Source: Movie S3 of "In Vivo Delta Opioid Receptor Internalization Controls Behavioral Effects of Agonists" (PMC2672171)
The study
The authors use knock-in mice in which the native delta opioid receptor is replaced by a functional fluorescent version, DOR-eGFP. They compare delta agonists for their effects on where the receptor is in neurons and on pain responses in the animal.

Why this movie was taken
It is part of a set comparing agonists on live cultured neurons. It shows a primary hippocampal neuron from newborn DOR-eGFP mice, grown about 10 to 14 days in culture, treated with the synthetic agonist ARM390 (AR-M100390) at 100 nM. Green is DOR-eGFP, the receptor itself; there is no other marker. Single panel, confocal, 63x objective with 4x zoom, 37°C. Agonist was added at time 0 and stayed in the bath. Images were recorded over 60 min with increasing time intervals, so frames are not evenly spaced in time. No clock or scale bar is visible in the first and last frames.

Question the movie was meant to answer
Does the distribution of the receptor in the neuron change while this agonist is present, and if so, how, when and where?

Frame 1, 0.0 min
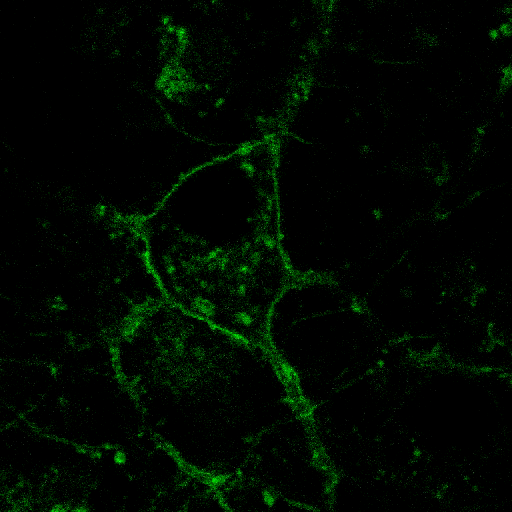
This hippocampal neuron makes delta opioid receptor from its own gene locus with eGFP fused to it, so the signal follows the receptor itself. DOR is a seven-transmembrane receptor that couples to Gi/o: at the surface, it can lower cAMP, restrain calcium channels and open potassium channels, making the neuron less excitable. From other work, strong agonists also trigger receptor phosphorylation and β-arrestin recruitment, followed by clathrin-mediated endocytosis and, for DOR, largely sorting to lysosomes. Activation and internalization need not go together, so the experiment asks whether ARM390 moves receptors off the surface while it occupies them.

At agonist addition, much of the receptor is at the plasma membrane: a thin, nearly continuous line bounds the soma and runs onto the bases of the dendrites, with signal extending along the thick process leaving the cell body. The nucleus excludes the receptor. The cytoplasm beside it already holds diffuse signal and scattered clusters, a few of them large and close to the membrane. Because ARM390 has barely had time to act, these are probably receptors in the Golgi and secretory pathway or in constitutive endosomes, although no compartment marker identifies them. Internalization would therefore have to appear as a thinning or broken surface line together with new puncta, since puncta alone are present at baseline.

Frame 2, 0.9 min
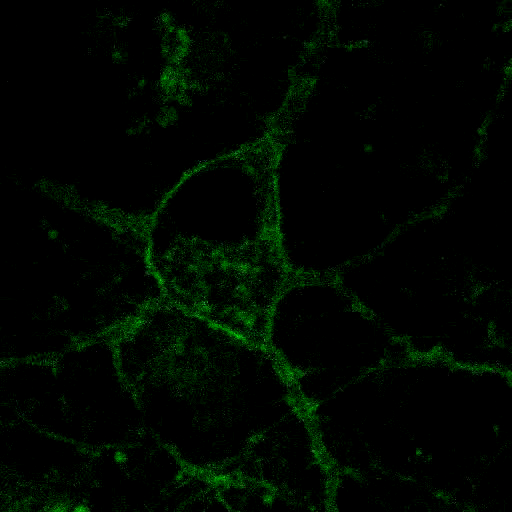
The receptor stays at the cell surface through the first minute of ARM390. An almost continuous line of DOR-eGFP still bounds the soma and follows the dendrite bases, with no gaps and no new row of puncta beneath it. Agonist binding and Gi/o coupling can occur within seconds, but this reporter shows only where the receptor is, so signalling may already be under way unseen. Receptor phosphorylation, arrestin binding and coated-pit assembly usually need minutes to shift enough receptor to notice, so an unchanged surface now does not tell us whether ARM390 internalizes it.

Several dendrites now carry receptor signal over longer stretches, and the surface line looks softer in places. Dendrites cannot grow or fill with receptor that far in under a minute; the focal plane has probably shifted, which also explains why the perinuclear clusters look different and less sharply defined. They cannot be read as newly formed or lost endosomes.

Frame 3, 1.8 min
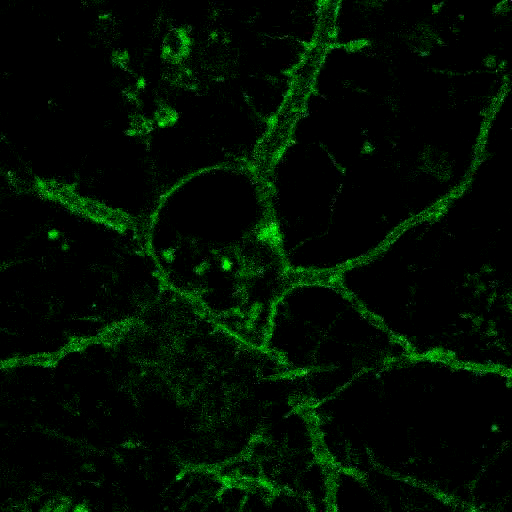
The neuron still holds its receptor at the surface almost two minutes into ARM390. DOR-eGFP traces a thin, continuous line around the soma, and along the thick apical-looking dendrite and the one on the opposite side of the soma it now resolves into two parallel edges with a dimmer core. That pattern fits receptor in the dendritic plasma membrane, including short side protrusions that may be spines or filopodia.

Compact clusters stand out in the cytoplasm, the brightest just beneath the nucleus, and a bright patch sits in the membrane between the nucleus and the dendrite beside it. Most do not lie where the clusters at agonist addition lay, but the surface line has not broken up to supply them. Dendrites and structures outside this cell sharpened at the same time, so a change of focal plane explains the contrast better than a burst of endocytosis. The clusters are probably pre-existing Golgi, secretory or endosomal pools cut at a new depth. Some early uptake below this resolution remains possible, but no net loss from the surface is visible.

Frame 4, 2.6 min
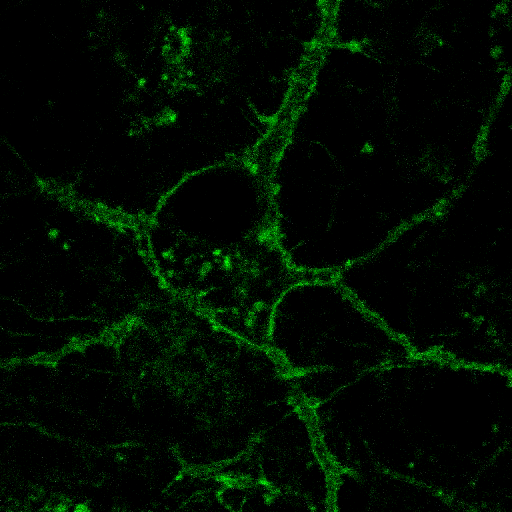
The neuron still keeps most of its DOR-eGFP at the surface 2.6 minutes into ARM390. The receptor line over the nucleus is thin and unbroken, and the membranes of the dendrite bases remain clearly outlined. The process at the soma's lower tip, joined to the cell body at first and cut off from it at 1.8 minutes, is joined again, while the long dendrite beside the nucleus becomes dimmer and patchier along its length. A process cannot detach and reattach this fast, so the optical section has moved again.

The cytoplasm beside the nucleus now shows a few more small, separate puncta among the clusters seen earlier, and the surface line alongside is somewhat beaded and doubled. Early endocytosis could produce both, but so could slicing an existing Golgi or endosome pool and a dendrite base at a new depth. The large clusters persist close to their earlier places, which favours pre-existing compartments. Uptake would become convincing only if puncta kept accumulating while the surface signal fell, and that fall is not evident here.

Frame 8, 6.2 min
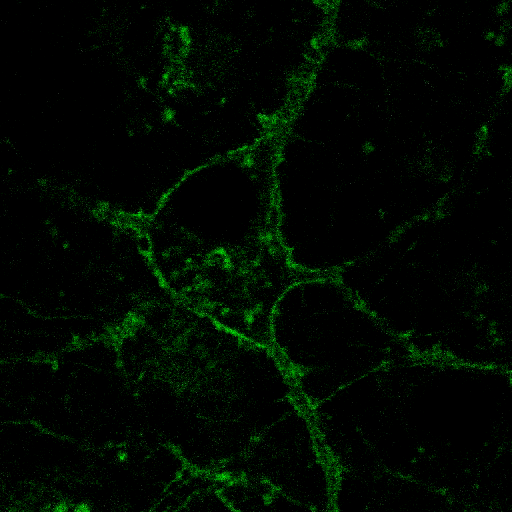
The neuron still holds DOR-eGFP at its surface after six minutes of ARM390, with no sign of a wave of internalization. The receptor line over the nucleus and along the lower soma stays thin and essentially continuous, and the thick dendrite's base even resolves into two membrane edges.

The puncta beside the nucleus have not kept accumulating, which weakens the early-uptake reading raised at 2.6 minutes. Two neighbouring clusters gradually become one curved structure, while others become less distinct amid diffuse signal. Remodelling Golgi or endosomes could do this, as could a slightly different slice through them. A small ring at the soma edge near a dendrite base developed from an already doubled line, so it is probably a membrane fold, though a large vesicle is possible.

Several dendrites fade along with structures outside this cell, pointing to focus drift, perhaps with bleaching, rather than selective receptor loss. Strong internalizing agonists can take longer than this to clear the surface, so slower uptake remains possible.

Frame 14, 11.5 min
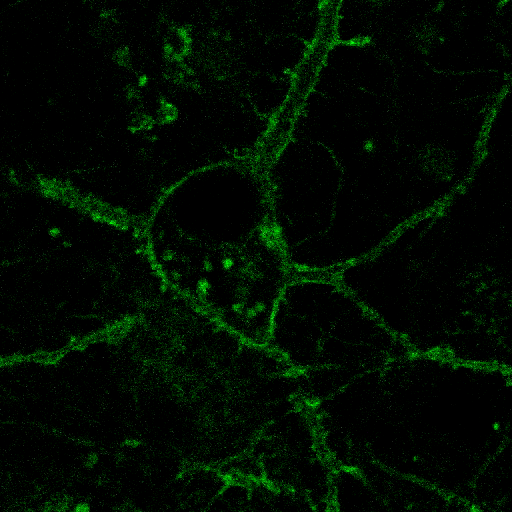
The neuron still keeps its DOR-eGFP mainly at the surface after more than eleven minutes of ARM390. The receptor line over the nucleus is thin but unbroken, and the thick dendrite again shows two membrane edges with side protrusions. The dendrites that had faded by 6.2 minutes regained signal abruptly between 8.8 and 9.7 minutes, so focus, rather than bleaching or receptor loss, explains that fading.

Beside the nucleus, receptor now sits in fewer, rounder, well-separated bodies against a darker cytoplasm. The curved structure first looked like an open ring, then a compact bright spot stood beside or in place of it, just as the focus jumped. These bodies could be late endosomes or lysosomes, or Golgi elements cut at a new depth; the sudden timing favours a different slice over new uptake. The lower soma membrane has become rougher and more beaded, which could be early endocytic clustering or an oblique cut. Without clear surface loss, ARM390-driven internalization remains unproven.

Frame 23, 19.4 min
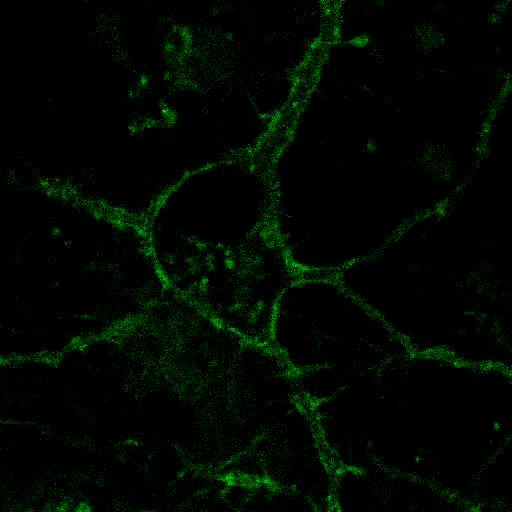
The neuron still holds DOR-eGFP at its surface after more than nineteen minutes of ARM390. The receptor line around the nucleus and soma remains essentially continuous, and the thick dendrite keeps its two membrane edges. The lower soma membrane, rough and beaded at 11.5 minutes, is now a cleaner line, so that beading was more likely an oblique cut than endocytic clustering.

Inside, receptor shifts from two dominant round bodies to a crowd of smaller, dimmer, more irregular elements beneath the nucleus. One of the two fades and elongates after about 14 minutes. The other keeps its place just beneath the nucleus, where it has stood since 9.7 minutes; it loses about 40% of its contrast between 16 and 19 minutes but is still the brightest body there. A short arc appears beside it for a few recordings. Endosomes or Golgi elements may be moving and remodelling, but the long dendrite beside the nucleus and a fine neighbouring process also fade, so a drifting optical section could contribute. Small new endosomes cannot be excluded. At a comparable stage of the study's companion Met-enkephalin recording, bright puncta already stud the dendrites and soma edge. The smooth dendrites here increasingly suggest that ARM390 drives little net internalization.

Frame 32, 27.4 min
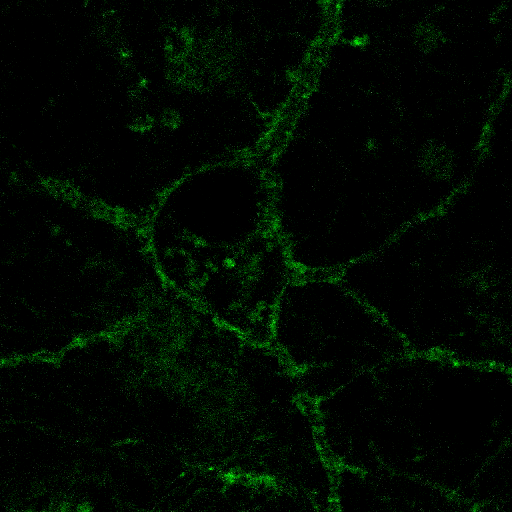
The neuron still keeps DOR-eGFP at its surface after about 27 minutes of ARM390. The receptor line stays traceable around the nucleus and lower soma, although it looks slightly dimmer and grainier. The grain comes and goes between recordings, so it does not indicate endocytic clustering. The membrane over the nucleus has lost roughly 15% of its signal since about 10 to 14 minutes, and the cytoplasm beneath the nucleus has lost a similar share. Surface and interior fading together fits bleaching or focus drift better than transfer of receptor from one to the other.

Inside, the receptor-bearing elements do not build up steadily. The compact body beneath the nucleus, dimmed at about 19 to 21 minutes, brightens again from about 22 minutes in the same place, while several neighbours become fainter or less distinct. Such a stable body fits a late endosome, lysosome or Golgi element better than a stream of new endosomes, though without a marker its identity is a guess.

The lower process is again separated from the soma, as it was at 1.8 and 11.5 minutes, probably because its connecting segment left the optical section. Slow turnover balanced by delivery remains possible, but substantial net internalization is not evident.

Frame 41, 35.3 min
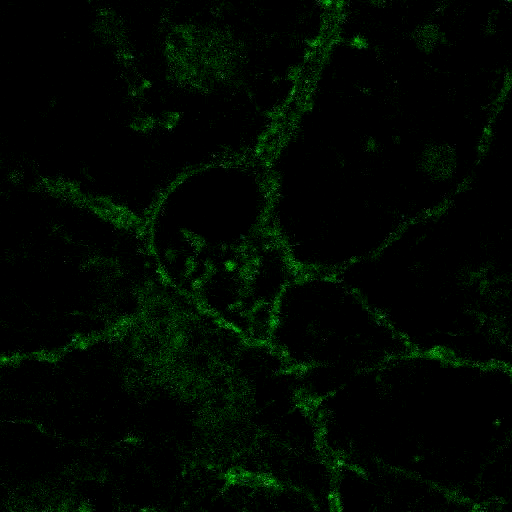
The neuron still holds DOR-eGFP at its surface after 35 minutes of ARM390: an unbroken receptor line surrounds the soma and the thick dendrite keeps its outline. The line over the nucleus is fainter now, but the dendrites dim too and no matching internal pool appears, so bleaching or focus is as likely as slow receptor loss.

Inside, the compact body beneath the nucleus stays bright and nearly stationary. Its neighbours look rounder around 32 minutes, then return to irregular, strand-like elements, with short curved strands near the lower soma. This reversible change suggests organelle remodelling or a shifting slice rather than steady endosome accumulation. The strands could be Golgi or tubular endosomes, but no marker tells them apart.

One limit is that acidic lysosomes dim eGFP, so receptor delivered there could be underestimated. Large-scale uptake should nevertheless deplete the surface, and clear depletion is not visible.

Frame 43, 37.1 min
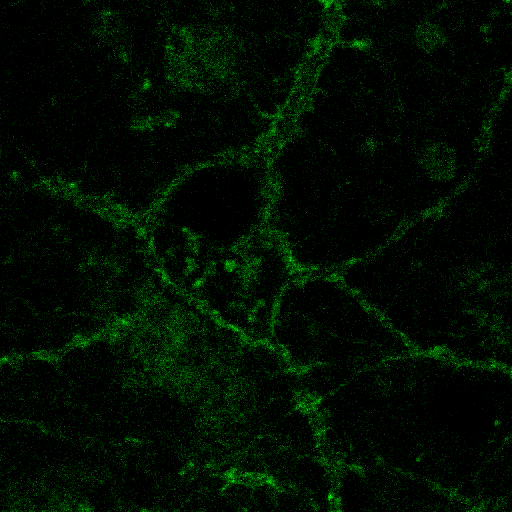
The neuron still holds its DOR-eGFP at the surface after 37 minutes of ARM390, and receptor along the membrane over the nucleus is easy to trace. It looks clearer than at 35.3 minutes, but so does everything else: just before this frame the whole recording brightens in one step, including the background and the diffuse signal outside this cell, which rises by about 40%. The membrane stands out from its surroundings hardly more than before. The neuron has therefore not visibly returned receptor to its surface, and brightness before and after this step cannot be compared directly.

The dendrite opposite the one beside the nucleus now runs smoothly into the soma membrane, where a rounded soma edge had separated them, and a fine process near the lower dendrite comes into view by 36.2 minutes, before the step. A new optical section through the same cell is more likely than growth or reshaping.

Inside, the compact body beneath the nucleus stays in place, while the curved strands near the lower soma shrink to one short element. Tubular endosomes or Golgi could have moved, or left the section. Either way, the neuron shows no accumulating endosome pool to indicate substantial net internalization.

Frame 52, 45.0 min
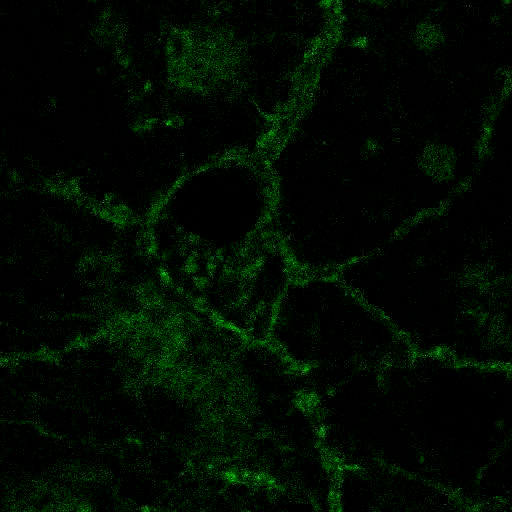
The neuron still keeps most of its DOR-eGFP at the surface after 45 minutes of ARM390. Receptor outlines the membrane over the nucleus, the lower soma and the dendrites, and no growing endosome pool appears inside.

The main change is internal: the compact body beneath the nucleus, nearly stationary for about 30 minutes, weakens from about 40 minutes and no longer stands out by 44. Several dimmer, similar-sized elements and short strands now occupy that cytoplasm. The body may have moved, split or acidified enough to quench eGFP, or simply left the optical section.

The last explanation is favoured because the side protrusion loses its visible link to the thick dendrite, a fine process by the lower dendrite fades, and the nuclear outline becomes rounder. A short gap in the soma membrane below the opposite dendrite opens at 43.2 minutes, narrows at 44.1 and is open again at 45. Such flicker points to sectioning too, although local receptor loss cannot be excluded. Substantial net internalization remains unsupported.

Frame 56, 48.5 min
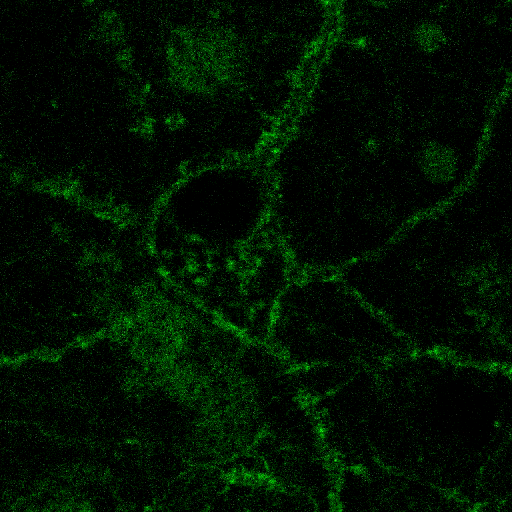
The neuron still keeps DOR-eGFP at its surface after 48 minutes of ARM390. Receptor outlines the membrane over the nucleus, and the lower soma membrane, patchy at 45 minutes, has filled in to a straighter, more continuous line. The gap below the opposite dendrite narrows and widens between recordings without growing steadily, which supports sectioning over local receptor loss.

Beneath the nucleus, receptor-bearing bodies briefly blur, then stand out as a group of discrete puncta by 47.6 to 48.5 minutes. Several, especially those nearest the opposite dendrite, were already there. Another reappears within about a micrometre-scale neighbourhood of where the long-lived compact body faded after 40 minutes, as expected if that body had left the section and partly returned. This is not clearly a new endosome pool, although slow uptake could add some. The whole recording, background included, also brightens in a single step at 48.5 minutes, so the fuller dendrites and crisper puncta in that frame are partly a recording effect.

At the soma's lower tip, a tapered side process is traced again. It was already visible at 1.8 minutes and several times since, so a shifted section reveals it rather than new filopodial growth. Substantial net internalization is still not evident.

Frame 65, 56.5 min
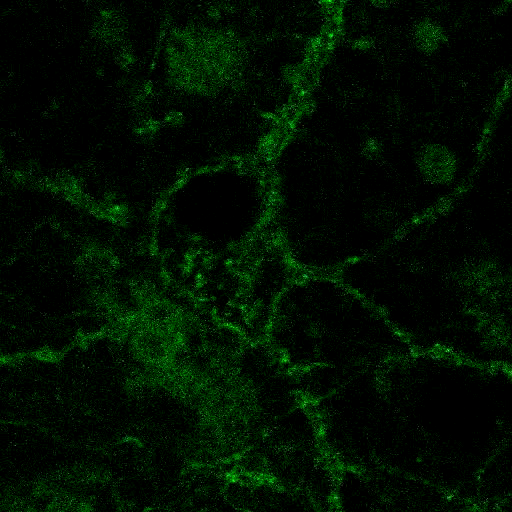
The neuron still holds DOR-eGFP on most of its surface after 56 minutes of ARM390, but the receptor line along the lower soma has become locally broken. It stays largely continuous until about 54 minutes, then its upper half, below the opposite dendrite, fades and fragments, leaving a short curved segment near the soma's tip. The membrane over the nucleus and the dendrites keep their receptor, so this is not a cell-wide loss.

Beneath the nucleus, receptor-bearing bodies change from rounded or curved elements to smaller, irregular ones reaching toward the broken membrane. Local endocytosis could produce this pairing. However, the same stretch was patchy at 45 minutes and then filled in, and now a dendrite's link to the soma fades while fine processes outside the cell appear or sharpen. A shifted section through a sloping membrane is therefore more likely, although late, local uptake cannot be excluded. Substantial net internalization remains unsupported.

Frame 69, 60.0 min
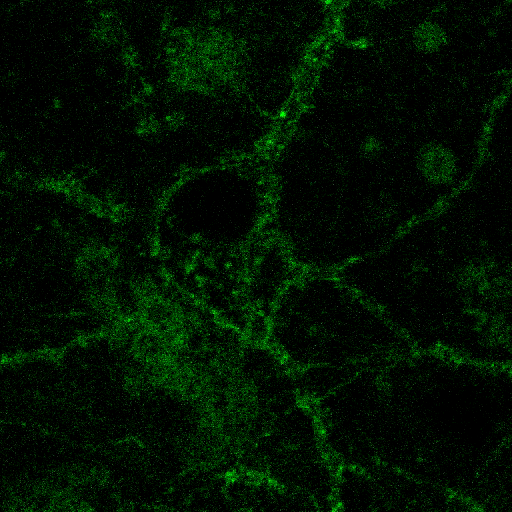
The neuron ends the hour of ARM390 with DOR-eGFP still at its surface. The receptor line along the lower soma, broken at 56.5 minutes, is largely restored by 57.4 and still traceable at 60. Refilling that membrane with new or recycled receptor between one recording and the next is unlikely. The side protrusion rejoins the thick dendrite at about the same time, so the break was most likely a sectioning effect rather than local uptake.

Beneath the nucleus, the receptor-bearing bodies stay about as numerous as before. One brightens at 59.1 minutes and dims again by 60, so it marks no growing endosome pool. The dendrites have not become studded with bright puncta.

Over the hour, this neuron shows no clear, sustained shift of receptor from surface to interior. The study's companion recordings with Met-enkephalin and SNC80 at the same 100 nM end with dendrites and soma full of puncta, and so does the one with ARM390 at 1 µM. ARM390 can therefore engage the endocytic machinery, but probably too weakly at 100 nM: in other work it is a partial agonist, with a half-maximal potassium-channel response near 36 nM, and at 10 µM it drives robust receptor phosphorylation and internalization in cell lines [PMC7244497]. Slow or balanced turnover would escape this single section, and surface location cannot show whether the receptors still signal.

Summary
This hippocampal neuron carries DOR-eGFP, a Gi/o-coupled receptor, along the plasma membrane of its soma and dendrites, with a smaller pool of puncta and diffuse signal in the cytoplasm and none in the nucleus. That internal pool was already present at agonist addition, so it cannot be a product of ARM390. Agonist binding can start signalling within seconds, but internalization also needs receptor phosphorylation, arrestin recruitment and clathrin-coated pits, and it should deplete the surface while filling endosomes.

The neuron showed no such sustained shift. Puncta seemed more distinct at 2.6 min but did not keep accumulating. Internal bodies then changed reversibly: one compact body beneath the nucleus kept its place from about 10 to 40 min, faded, and a spot reappeared at nearly the same place at 48.5 min. The lower soma membrane broke locally at 45 and 56.5 min and largely refilled each time. The receptor line over the nucleus lost roughly a third of its prominence, mostly between about 20 and 30 min, yet stayed nearly continuous. Up to about 35 min the cytoplasm faded too, which fits bleaching or drift. Repeated focus shifts explain much of the visible change: 1.8 and 11.5 min show nearly the same section, 0 min a different one. The whole recording also brightens in steps at 30.9, 37.1 and 48.5 min, so later brightness cannot be compared directly with earlier. Frames were not evenly spaced, so all times are nominal.

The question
The movie answers partly. While ARM390 was present at 100 nM, this neuron kept DOR-eGFP mainly at the surface, and no clear, lasting redistribution to the interior appeared in soma or dendrites. The 0, 27.4, 45 and 60 min frames show this best: the soma outline persists, the dendrites stay free of bright puncta, and the bodies beneath the nucleus form no growing pool. Local membrane gaps mostly reversed, and a small one near the opposite dendrite at 60 min falls where that dendrite's base also leaves the section. In the study's companion recordings, Met-enkephalin and SNC80 at 100 nM turn the smooth receptor outline into puncta, raising the number of bright spots about four- to sixfold; the same count does not rise here. ARM390 at 1 µM also produces puncta, about threefold more, so its weak effect here is probably a matter of dose and partial efficacy rather than an inability to internalize DOR. Modest loss remains possible, and one drifting section of one cell, without a vehicle recording, cannot exclude slow or balanced turnover.

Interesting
1. The neuron holds a standing internal receptor pool from time 0. It could be Golgi and secretory reserve or constitutively recycling endosomes. Its presence is certain, its identity unknown. Golgi, Rab and LAMP1 markers, or surface antibody feeding without agonist, would separate these sources.

2. A short side protrusion on the thick dendrite carries receptor in an enlarged tip, clear at 2.6 min and still present at 60. It could be a spine, placing DOR near a synapse, or a filopodium or a contacting neurite. Confidence in a spine is low. Postsynaptic and presynaptic labels with a membrane fill would test it.

3. Diffuse signal beside the lower soma, and two rounded bodies beyond the dendrites, become more prominent by 45 to 60 min. Much of this rise comes in the steps that brighten the whole recording, so it is probably not receptor leaving this neuron. Out-of-focus neighbouring cells or glia are the likeliest source, with autofluorescence or released material less likely. Z-stacks at fixed settings, receptor-negative cultures and a glial marker would distinguish them.

